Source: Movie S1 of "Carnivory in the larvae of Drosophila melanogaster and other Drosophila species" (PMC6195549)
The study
The author offers adults and larvae of Drosophila melanogaster and other Drosophila species different foods in culture vials, including meats, fruits and yeast-containing media, and follows behaviour, egg laying and development.

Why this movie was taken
It belongs to the tests in which two foods are available together. A piece of fresh beef (0.8 g in the described set-up) is placed on cornmeal medium (cornmeal, sucrose, agar, dry yeast) and covers only part of it, so the animals can reach both. The flies are a wild-type D. melanogaster strain collected in Beijing; adults and larvae are present. It is an ordinary colour video through a stereo microscope with a compact camera on the eyepiece; there is no fluorescent marker or stain, so colours are natural or due to lighting. Single panel, edited with video software; the field of view differs between the first and last frames. Time per frame, age of the culture and scale are not stated.

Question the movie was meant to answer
How do adults and larvae behave on and around the beef when cornmeal medium is also within reach?

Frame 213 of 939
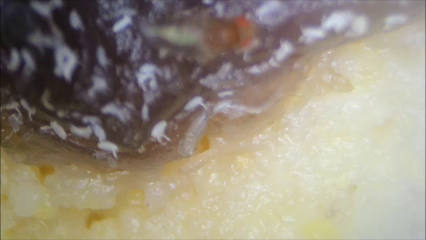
This is a small food-choice community: egg-laying flies, their eggs and their larvae on beef, with cornmeal medium in reach. A female tastes a surface with her legs, mouthparts and ovipositor before laying, so where her eggs lie records her choice of site. Larvae hatch after about a day at 25 °C, then scrape and swallow softened food with their mouth hooks, needing protein and sterols to grow. In other work, yeast and other microbes supply much of this, and beef could provide it directly or through the microbes growing on it. The test is whether the animals use the meat when a standard diet lies beside it.

Here the beef has already been used for egg laying. Pale ovals about a fifth of the adult's length lie along its margin, several carrying the paired dorsal appendages, breathing filaments that keep gas exchange going on wet food. Some blurred white patches may be glare or fat. A few translucent, crumpled cases are probably hatched eggshells, and a clear, segmented body roughly two egg-lengths long at the meat's edge is probably a young larva. One adult stands on the beef, its pale abdomen perhaps swollen with food or eggs. The exposed cornmeal shows no clear eggs, but one frame cannot establish preference or feeding.

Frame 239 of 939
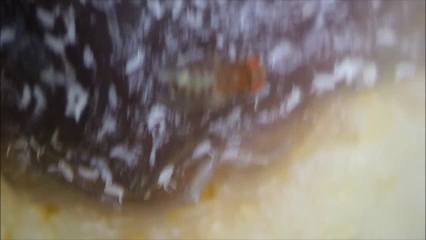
The adult is staying put on the beef while others use it too. It keeps the same place relative to the eggs along the margin, and the whole scene shifts together at the end because the field was moved. A second adult darts past over the dark rim behind it and is gone at once, so several flies visit this patch. A fly that holds its position on food may be feeding, tasting it or resting, and the mouthparts are hidden, so this shows contact with the meat but not intake.

As focus rises toward the fly, its abdomen resolves into dark plates separated by broad pale bands. These are probably soft membranes between the plates, stretched by a full crop or ripe eggs, which supports the earlier suggestion of swelling. A dark male tip is not evident, but the wings and blur leave the sex uncertain.

The eggs stay intact with their filaments spread, and none hatches. The clear, segmented body at the meat's edge does not crawl away; it could be a resting larva, one feeding with its head hidden, or a shed skin.

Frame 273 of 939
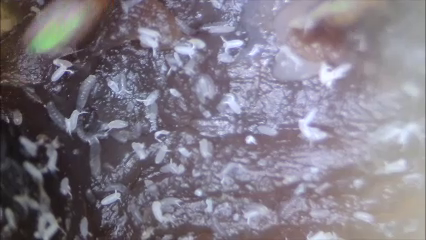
Adults are ranging over the meat, and at least one larva is crawling among the eggs. The resting fly turns and walks away across the eggs, and another adult then enters from the opposite side. Neither stays with its mouthparts in view, so this is probably exploration, with feeding unproven. The eggs keep their places as the flies pass, most likely held by wet contact and a tacky shell surface.

The wider view corrects the impression of laying mainly along the margin: eggs with spread filaments also dot the meat's inner surface. Such a load probably reflects many layings, perhaps by several females, though egg density on the cornmeal remains unmeasured.

Several translucent, ringed bodies, about one to two egg-lengths long, lie among them, the size expected of young larvae. One, about two egg-lengths long at the edge of a wet hollow, is alive: it starts as an arc with a gap between it and the nearest egg, then straightens and closes that gap while the surrounding eggs keep their spacing. This is how body-wall muscles advance a larva over a surface. The other ringed bodies do not visibly move, so some could be resting larvae or shed skins. Mouth-hook strokes cannot be made out.

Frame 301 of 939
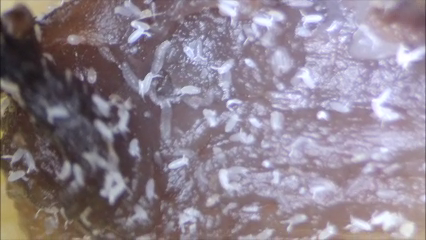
The adults have left this patch, and the larva at the wet hollow remains beside the egg it has reached: the fly at the edge is gone within a few frames, and none returns. The eggs and the other ringed bodies then slide together as the field moves, so that shift is not crawling.

The larva's leading end now lies against the egg's filaments and its body flexes slightly, with segments visible along it. It may be probing, pushing under the egg, or working at softened tissue in the hollow, but its head is hidden and no rhythmic pumping can be made out. The neighbouring ringed bodies keep their angles to the eggs around the same hollow. They could be resting or buried larvae, or shed skins.

Egg laying also extends over the dark rim and down its flank toward the cornmeal, where eggs with filaments lie. The rim is probably dried meat with oxidised myoglobin. Only a sliver of cornmeal shows, with no clear eggs, so females evidently used meat within reach of the medium, but preference remains untested.

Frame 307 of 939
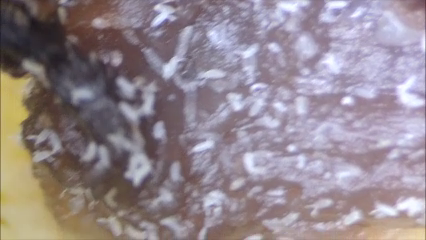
The brood did not visibly change: eggs and ringed bodies keep their spacing and angles as the field slides, no adult enters, and nothing hatches. The larva at the wet hollow keeps its end against the egg, but so brief an interval leaves feeding and rest unresolved, and the blur at the end would hide fine mouth-hook strokes.

The slide brings more of the meat's lower flank into view, with further eggs close to where it meets the cornmeal. Many of these eggs lie exposed along their whole length. D. melanogaster females, unlike D. suzukii, do not usually lay into intact tissue (PMC6549446), so exposed eggs on a firm surface are expected, and exposure alone does not show that the meat resisted the ovipositor. It does matter for comparing foods: more cornmeal is now exposed and shows no clear eggs, but it is out of focus, and eggs lodged in soft medium would show little more than their fine filaments.

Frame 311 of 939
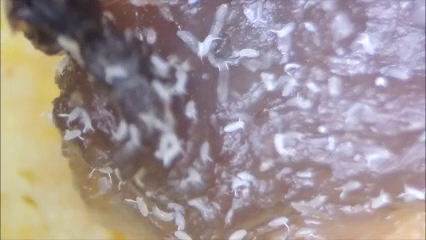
The brood did not visibly change: eggs and ringed bodies keep their spacing and angles as the field slides, and no adult returns. The sharper focus, however, shows better what condition the eggs are in. Along the lower flank, beside the cornmeal, several are plump and smooth with filaments projecting free of the meat, so they have not collapsed from drying or hatching. The waxy layer beneath the shell probably holds their water while the filaments keep an air path open. Whether the embryos are alive cannot be seen. A curved, hollow-looking form on the rim could be an emptied shell or two eggs touching.

At the wet hollow, an egg with filaments lies where two ringed bodies meet, one of them the larva that crawled up to it. Their meeting point could mark a shared feeding spot, but overlap with the egg hides both ends and could create the same appearance. More cornmeal is exposed without clear eggs, but it remains too soft in focus to exclude buried ones.

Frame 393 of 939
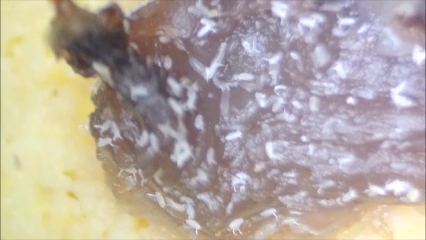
An adult climbs the dried rim and settles at its tip, while the larva at the wet hollow pushes on past an egg. The fly comes up from the meat's base, walks quickly over the rim's egg clusters without stopping, and reaches the upper end. A wing then shows there, and as the field moves the blurred body is still at the tip. In other work, laying follows repeated contact of the mouthparts and ovipositor with the substrate (PMC6549446), and this fly made no such stop on the egg clusters. The same eggs reappear behind it, with no clear addition and nothing dislodged. Its mouthparts and sex cannot be made out.

The larva's visible hind end has moved toward the egg by roughly two-thirds of an egg-length since it was first seen, while the neighbouring eggs keep their spacing. Its front end has slid out of sight behind or beneath that egg. It is probably burrowing for wet, softened tissue or cover, though hidden mouth-hooks leave feeding unproven. The other ringed bodies around the hollow stay still.

The wider final view exposes more cornmeal, again without clear eggs or larvae on its surface, while filamented eggs continue down to the meat's base. Animals inside the medium would remain hidden.

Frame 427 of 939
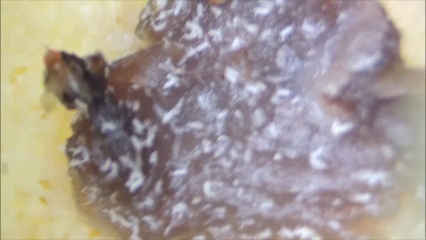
The adult at the rim's tip is holding its perch, now recognisable as the field widens. The raised, reddish end resolves into a head with red eyes facing out over the cornmeal and wings folded back along the dark meat; only the small brown knob beside it is meat. It may be resting, tasting or sampling odour from this raised point. Its proboscis is not visible.

The brood shows little change. The larva at the wet hollow has only its hind part showing beyond the egg, and its front end is still hidden, which fits a pause or slow burrowing. Fine feeding strokes would be too small to see as focus softens.

The wider view shows how far females have used the meat: another lobe beyond the rim is also crowded with eggs or ringed bodies, so laying probably extended over much of the piece. The pale fold at the far side, perhaps fat or connective tissue, carries few clear ones. Females may have favoured wet, rough muscle for grip and moisture, but blur could hide eggs on the fold. The exposed cornmeal still shows no clear eggs on its surface.

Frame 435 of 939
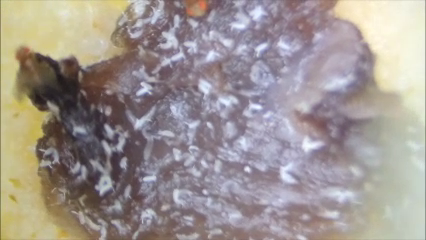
The brood did not visibly change: eggs and ringed bodies keep their spacing as the field slides, and none hatches. The larva by the wet hollow keeps its hind part out beyond the egg and its front end hidden, so it is probably pausing or feeding out of sight. Eggs on the far lobe now separate more clearly, supporting widespread laying.

On that lobe, a rounded body with a tan centre and bright red sides comes into view. It is probably the head of an adult, its eyes showing screening pigment. It holds its place among the eggs, so a fly may be resting or feeding there, but no proboscis is visible. The adult at the dried tip also stays, its red-eyed head still over the edge facing the cornmeal. Two adults are thus stationary on the meat at once, neither on the medium in view.

A few blurred pale marks on the shaded surface beyond the fold could be eggs or glare, so laying off the meat cannot be ruled out.

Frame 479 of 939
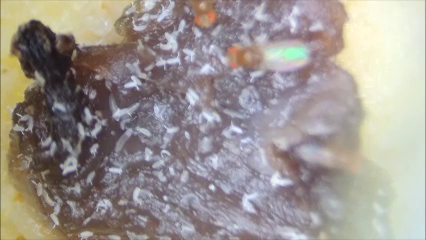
Adult traffic over the meat picks up, while the eggs stay put. The adult perched on the rim's tip leaves almost at once, exposing bare dark meat where its head and wings had been.

Three adults then share the patch. One crosses the egg-strewn muscle, climbs onto the pale fold and moves down its far side without a clear stop. A second reaches the far lobe, turns, and stays with its head less than a body length from the adult already there, whose thorax now confirms the identification. That resident barely shifts among the eggs. The two stationary flies may be feeding or sampling, but no proboscis shows, and there is no contact or wing extension to suggest courtship. Meat or microbial odours and fly pheromones could all draw them here.

Eggs keep their arrangement as the field rotates, even after the crossing. Beside the wet hollow, the straight ringed body below the egg begins to part from the curved piece it had been touching. Because neighbouring eggs do not separate in this way, a second larva is probably starting to move.

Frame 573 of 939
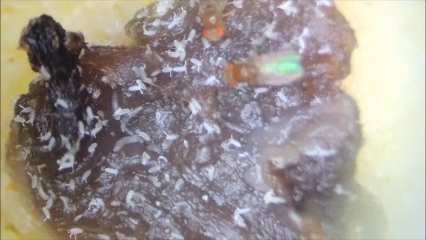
A second larva is now clearly alive beside the wet hollow. The lower body, nearly straight at first, swings one end toward a neighbouring egg and then holds a curved, longer-looking shape, while the nearby eggs keep their spacing. An empty skin would not bend this way as the field drifts. About two egg-lengths long, it is probably a young larva, perhaps first instar, using its body-wall muscles to sweep its front end across the meat, searching for softer food. No mouth-hook strokes are visible, so feeding remains unproven. The first larva, tucked behind the egg in the V-shaped pair, shows little change.

Adults split into stayers and passers-by. The two on the far lobe remain, the later arrival only pivoting and edging forward, probably because they are sampling, feeding or resting. Another walks quickly from the lobe onto the pale fold and leaves. A blurred reddish body lingers at the fold's foot, probably the earlier walker, close to the cornmeal.

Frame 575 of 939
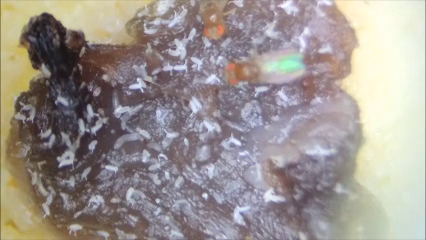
The brood and the two adults on the far lobe did not visibly change over this very short interval, but the adult at the foot of the pale fold has gone. Its blurred reddish body, still there a moment ago, gives way to bare grey shadow. A fly can walk or jump clear this quickly, although a cut in the edited video could also hide its exit. It was close to the cornmeal, but its destination is out of view, so this does not show a switch between foods.

The larva beside the wet hollow holds its curve against the neighbouring egg, with its segments still visible. It has probably paused between sweeps or is probing with its head hidden, and two frames are too few to show a feeding rhythm. The lobe's two flies keep their spacing and posture, consistent with sampling, feeding or rest, with no proboscis in view.

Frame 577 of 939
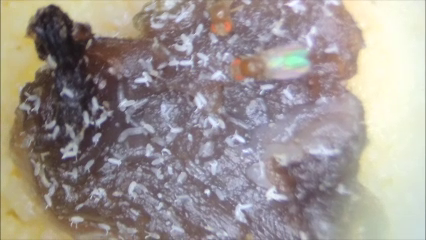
The brood and the two adults on the far lobe did not visibly change over this very short interval: both flies keep their posture and spacing as the meat drifts through the field, and no other adult enters. That fits continued sampling, feeding or rest, but two frames cannot separate these.

The larva beside the wet hollow keeps the same curve against the neighbouring egg. No contraction travels along its segments, so it is probably still paused, and the V-shaped pair also holds its angle.

Beside the dried rim, a few ovals look tan or pinkish and lack clear filaments, unlike the white, filamented eggs around them. They could be dead or unfertilised eggs that have discoloured, emptied shells letting the meat show through, or bits of tissue. If they are eggs, the brood may be mixed in age or condition, as repeated laying would produce.

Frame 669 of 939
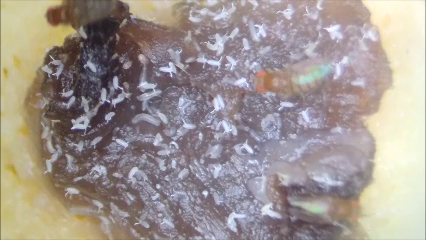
Adults keep redistributing over the meat while two larvae shift beside the wet hollow. One of the two flies on the far lobe walks off across the muscle to the dried rim. A second climbs the egg-covered flank from the meat's lower margin and both move up to the tip, where one remains at the end, facing out over the cornmeal. Odour or shared attraction to this perch could draw them together; no wing extension is visible to suggest courtship.

The fly left on the lobe holds its place, then shifts its wings to one side and exposes a banded, slightly bent abdomen. This is probably wing grooming with the hind legs, although probing with an ovipositor is possible; no new egg appears. Another adult settles at the fold's foot, its head near the meat's edge, but no feeding on either food is visible.

The eggs on the rim keep their arrangement despite the traffic. The lower larva arches and brings its free end down beside the neighbouring egg. The one tucked in the V draws in alongside its egg, so its projecting part shortens and a gap opens between them. Both fit slow local searching, with no clear feeding strokes.

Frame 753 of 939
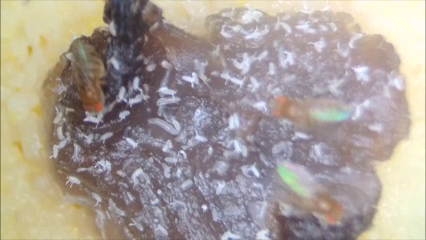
Two adults leave the dried tip and use the meat differently: one stops among the eggs, the other keeps walking. The first comes head-down along the rim's flank and settles with its head low against an egg cluster, hardly moving afterwards. This is the best feeding candidate so far, since flies lower the head to extend the proboscis onto food. The mouthparts are hidden, though, so tasting or rest remains possible. Its broad abdomen has separate dark bands with pale membrane between them, probably a female distended by food or eggs.

The second lingers beside the tip, then quickly crosses the egg-strewn muscle, passes the lobe's resident without visible courtship and reaches the pale fold, so it is probably still exploring. The resident folds its wings over its abdomen, then bares the bands again; no new egg is evident, which favours grooming over laying.

The eggs keep their arrangement. The lower larva by the wet hollow straightens from its arch, then hooks its free end around the tip of the neighbouring egg and holds still. This is a real change of shape, since the egg beside it turns little. Its front end may have found wet film under the egg, but feeding strokes remain unseen.

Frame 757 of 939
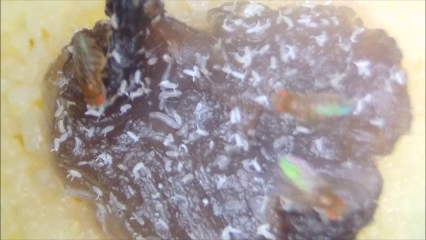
The adults and brood did not visibly change over this very short interval. All three flies keep their places as the meat drifts through the field. The probable female on the rim's flank still has her head low against the egg cluster. This fits feeding, prolonged tasting or rest, and her proboscis remains hidden. The walker that reached the pale fold has paused there, its head toward the dark edge, so its exploration is at least briefly interrupted.

The larva beside the wet hollow keeps its shape. Pale lines running lengthwise through it and the neighbouring ringed body in the V are probably the main tracheal trunks, the air-filled tubes that carry oxygen from the spiracles to the tissues, although glare along a moist cuticle could look similar. If they are tracheae, they support the identification of both as larvae, which their earlier movements already suggest, but they do not show feeding.

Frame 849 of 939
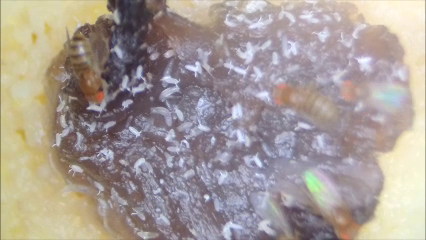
Both larvae beside the wet hollow change shape. The upper one, straight against its egg at first, bends into a hook before any adult comes near, so it is searching or shifting on its own. The lower one then draws its free end back from the neighbouring egg and hooks sideways, opening a gap while the eggs keep their places. Its clearest bend follows an adult's arrival with its head almost on the larva. In other work, gentle touch near the head makes larvae withdraw, pause and swing the head (PMC3514245), so contact may have triggered this. However, it had begun to shift slightly beforehand and contact is not resolved, so a spontaneous search sweep also fits.

The visitor has a dark, blunt abdominal tip, making it the first probable male. It pauses twice with its wings held wide, turns, and runs off along the meat's lower edge; no orientation to another fly shows courtship. An adult soon standing at the fold's foot is probably the same one. The probable female on the rim keeps her head low at the same eggs throughout, strengthening the feeding case, though her proboscis stays hidden. She and the lobe's resident part their wings, exposing banded abdomens; grooming or reacting to neighbours could explain this.

Another adult comes in from the cornmeal side and climbs onto the lobe, so the meat keeps drawing flies even with medium underfoot.

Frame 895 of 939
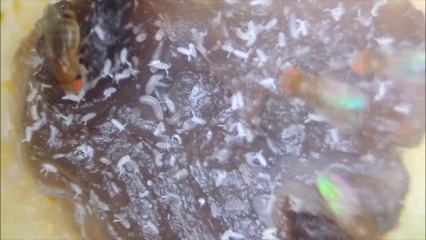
The probable female on the rim is tidying her wings without giving up her place at the eggs. Her parted wings shift across her banded abdomen and settle back over it, while a hind leg reaches along her side toward the abdomen's tip. This favours grooming over a reaction to neighbours. In other work, hind-leg sweeps remove particles from the wings and abdomen. Her head stays low at the same egg cluster throughout, so her front end may be feeding or tasting while the hind legs groom, but no proboscis is visible and no new egg appears.

The lobe's resident also keeps its place and folds its wings back late, so exposing the abdomen was a passing posture, not evidence of laying. Another fly leaves the fold's dark edge early, while its neighbour stays.

The lower larva by the wet hollow stretches its free end a little farther and remains curved. Its ringed neighbour keeps a bent shape, continuing the hook it formed earlier, which supports two live larvae at this hollow.

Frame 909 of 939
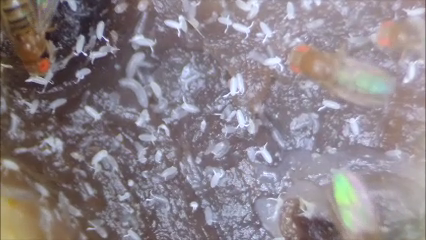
The probable female on the rim starts another wing-moving bout while her head stays at the same egg cluster. Her wings, lying over the abdomen at first, swing to one side and leave the dorsal plates bare by the end. Repetition without a step away fits intermittent grooming, although no hind-leg stroke is clear this time. No new egg is evident, but her abdomen's tip passes out of view, so laying cannot be excluded. In sharper focus, narrow dark bands alternate with wide pale ones, again suggesting a distended abdomen. A translucent strip beneath her head could be a mouthpart, a foreleg, an emptied eggshell or meat tissue, so feeding is still only probable.

The two flies on the lobe keep their places. The one on the fold turns its wings or body slightly but does not leave, so the meat continues to hold several adults at once. The two larvae by the wet hollow keep their curves, so they have probably paused between movements.

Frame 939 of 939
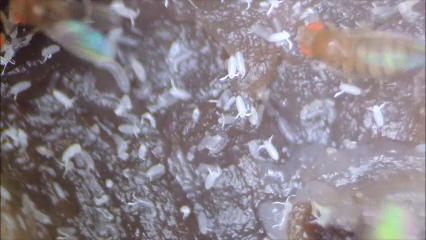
The lobe's resident is also probably grooming while it keeps its place. Its wings bare the abdomen, swing over one flank, fold back and open again, while its head stays beside the same egg. The broad abdomen with wide pale bands suggests another well-fed or egg-filled female, though no hind-leg stroke, proboscis or new egg is visible.

The other adults reshuffle. The lobe's second fly leaves early; an adult then runs across the muscle from that side, probably the same one, and stops near the probable female on the rim, whose head has barely moved. The fold's occupant edges away from the dark meat. Food odour or the female's presence could have drawn the runner, but no courtship is visible. Its wings end over one larva by the wet hollow and reach the other, whose exposed part does not recoil, perhaps because they do not touch it.

The movie thus ends with adults sharing egg-laden meat that holds at least two living larvae. Feeding stays probable, and preference over cornmeal untested.

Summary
Fruit flies find food and egg-laying sites by smell, taste and touch, and a female's choice decides what her larvae eat first. This beef was already a nursery when the movie began: filamented eggs lined its margin at frame 213, and wider views (273–427) showed them over the inner surface, dried rim, flank and far lobe. No laying or hatching was seen, so the brood records earlier visits.

Adults came and went. One climbed the rim and perched on its tip (315–439); from 461 three shared the patch, some crossing, others staying. A probable female settled head-down among the rim's eggs by 690 and remained there to the end. She and the lobe's resident repeatedly moved their wings (645–939), probably grooming.

Two larvae by a wet hollow are alive. One straightened and pushed in behind an egg (255–379), then bent into a hook by 795. The other swung its front (487–573), hooked round an egg by 741 and pulled back by 813. Both are about two egg-lengths long. Other ringed bodies may be resting larvae or shed skins.

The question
The movie answers this partly. Adults readily visit and remain on beef with cornmeal in reach (399–939), and one comes onto the meat from the cornmeal side (825–841). Females had laid many eggs on it (311, 573, 753). At least two larvae live on its surface, crawling and searching locally without leaving (255–849). Feeding is probable for the head-down adult (690–939), but no proboscis extension or mouth-hook stroke is visible, so intake is unproven for either stage.

Preference is not answered. The exposed cornmeal shows no clear eggs or larvae and no adult settling, but the filming follows the meat, the cornmeal is often out of focus, and buried eggs or larvae would be hidden.

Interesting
First, both moving larvae worked at the same wet hollow and repeatedly put an end against or under eggs (271–379, 717–797). They may be seeking wet, softened tissue or cover. I am confident of the movements, less of the motive. Film the hollow at higher magnification with dyed beef, and compare how long larvae stay in cut hollows and on flat meat, with and without eggs.

Second, one larva bent away as a probable male's head came close (799–813). This could be touch-evoked avoidance, making adult traffic a disturbance for the brood. My confidence is low, because it had begun shifting beforehand and its neighbour bent with no adult near. Touch larvae with a fine hair, and silence their touch-sensitive neurons.

Third, the probable female on the rim moved her wings, with one hind-leg reach, while her head stayed at the same eggs (819–909). Flies might groom without giving up a food site. I am fairly confident of the posture, unsure of simultaneous feeding. Side-view video of the proboscis with dyed beef would test it.

